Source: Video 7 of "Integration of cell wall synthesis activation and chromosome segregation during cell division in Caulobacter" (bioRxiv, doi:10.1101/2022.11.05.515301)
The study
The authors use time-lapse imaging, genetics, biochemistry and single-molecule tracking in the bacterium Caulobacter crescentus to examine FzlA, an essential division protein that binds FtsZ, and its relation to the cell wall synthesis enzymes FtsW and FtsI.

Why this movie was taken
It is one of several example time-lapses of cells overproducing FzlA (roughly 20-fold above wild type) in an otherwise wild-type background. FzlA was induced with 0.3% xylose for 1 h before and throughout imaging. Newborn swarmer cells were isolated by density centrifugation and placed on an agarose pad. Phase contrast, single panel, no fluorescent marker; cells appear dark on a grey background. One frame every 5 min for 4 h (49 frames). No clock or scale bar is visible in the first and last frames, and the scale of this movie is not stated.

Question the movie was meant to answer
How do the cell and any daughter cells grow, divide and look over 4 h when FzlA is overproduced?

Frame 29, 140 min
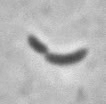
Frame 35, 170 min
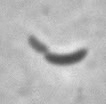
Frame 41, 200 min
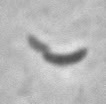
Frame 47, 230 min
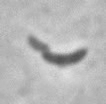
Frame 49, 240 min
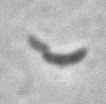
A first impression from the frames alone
A fixed protrusion forms on the convex side of a non-growing cell. The convex outline may become slightly angular by about 195-205 min. A small point is visible from 210 min and persists at the same place to 240 min, with no matching pinch on the concave side (seen). It lies slightly toward the inner, new pole, about where the next divisome would be expected. Inference: wall cleavage or misdirected synthesis at a new FtsZ-FzlA ring weakened the wall on the side away from crescentin. An outer-membrane bleb, an ectopic pole or a local kink are alternatives. It is notable because the cell is not growing.

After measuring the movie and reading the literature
Stalled, fading bacterium grows a small side bump
After its sister lysed, one bacterium that had stopped growing faded slightly and developed a tiny fixed bump on its outer curve; the bump is real but close to the resolution limit, seen in one cell, and of untested cause.

The cause of this bump is untested: the movie has no wall, membrane or FtsZ marker, and the bump was seen in one cell.

Caulobacter cells overproducing FzlA divide fast, and some die at division. Here one daughter lyses at about 145 min. The first reader noticed that its longer sister, no longer growing, later gains a small point on its convex side.

The point is real. A strip just outside the outline sits at grey level 190-193 until 190 min, falls to about 180 at 195 min and to 172 from 215 min. Elsewhere on that cell the largest change is -7.5, against -17.7 at the bump. The outline moves out by about 0.4 px, up to 0.7, and the concave side stays put. Drift is at most 0.2 px and edge sharpness shows no focus change. Noise peaks suggest refreshed codec frames at 180 and 240 min; the first lacks the bump, the last shows it. Onset is therefore bracketed only between those times. At about 65 nm per pixel (inferred) the outline shifts 25-50 nm, near the limit of phase contrast.

The first reader missed that the cell also fades. Its tip has not advanced since about 105 min, and from about 180 min its core loses some 10% of contrast, most beside the bump. Total phase signal falls only 3-5%, so flattening or swelling is possible, and it does not lyse on camera. Two halted daughters in Video 5, measured the same way, show no comparable bump and little fading. The count is therefore 1 of 3 halted daughters measured.

The best guess is a local bulge or bleb of a failing envelope, slightly more likely than not. A vesicle or debris from the lysed sister is the main rival; fixed place and continuity with the outline argue against it. The first reader's cause, a new FtsZ-FzlA ring damaging the wall, is compatible with a position 0.41 of the cell from its new pole, but one position cannot discriminate.

The paper describes lysis and arrest; I found no mention of a bump. Its Fig. 6A uses this same cell with a faint unmarked angle, and Fig. 1 gives rates only. One-sided bulging with lysis is known in Caulobacter lacking OpgH, protrusion before lysis in drug-treated E. coli, and leaky envelopes with hyperactive FtsW and FtsI. What is new is one small example under FzlA overproduction. The deciding test is membrane, wall and FtsZ imaging in many halted daughters.

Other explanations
1. Wall damage by a new FtsZ-FzlA ring (first reader), about 12%, a subset of envelope failure. For: 0.41 of the axis from the new pole is near a stalked cell's next division site; plating toxicity needs both FzlA activities. Against: no FtsZ or wall marker, no pinch, no growth; a random site falls in 0.35-0.51 about one time in six (inference).
2. Debris or a vesicle from the lysed sister touching the cell or coming into focus, about 25%. For: background particles change contrast (one smudge -16.5 to -2.8), sister lysed earlier, and the bump stays paler than the cell. Against: fixed place, continuous with the outline, no particle seen arriving, about 1 µm from the junction, stable edge slopes.
3. Outer-membrane bleb with intact wall: included in the best explanation, not separable at this resolution.
4. Ectopic pole or stalk, <5%: no elongation of the bump after 215 min.
5. Whole-cell kink or rotation, about 5%: concave edge unmoved at the bump, though the junction does shift.
6. Compression or noise, <5%: frame 49 shows it.

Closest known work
Nearest: PMC11389396 (passages opened). OpgH depletion in Caulobacter gives asymmetric bulging, on either side of the outline, and lysis. Same: one-sided bulge and envelope failure in this species. Differs: OpgH loss, prominent bulges over hours, many cells. Left as new: only that one such small bump appeared in one halted daughter under FzlA overproduction.
PMC8372035 (passages opened): E. coli under cephalexin forms a protrusion, swells and lyses. Differs: drug, filaments, seconds to minutes, explosive lysis.
PMC4211646 (passages opened): hyperactive FtsW/FtsI compromise the Caulobacter envelope; no bump in passages read.
PMC5760450 (passages opened): FzlA overexpression without a significant length defect; no bump in passages read.
PMC13046382 (passages opened): wall recycling, passages shown not relevant. PMC9111525 (searched for two terms, no match).
The FzlA-FtsW activation paper cited by the source did not come up.

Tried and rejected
Drift, codec carry-over (frames 37 and 49), defocus and a local whole-cell kink do not explain the bump. The cubic fit in a check was truncated after frame 40 and not used. A repeat in Video 5 was measured and not found. Measurements against the reading: total phase loss only 3-5%; left flank also darkens a few grey levels; the lysed sister shows an equally large outline change (-15.9), which goes with the shift at the junction rather than a bump. Codec type was inferred from noise peaks. Bump volume was not estimated.

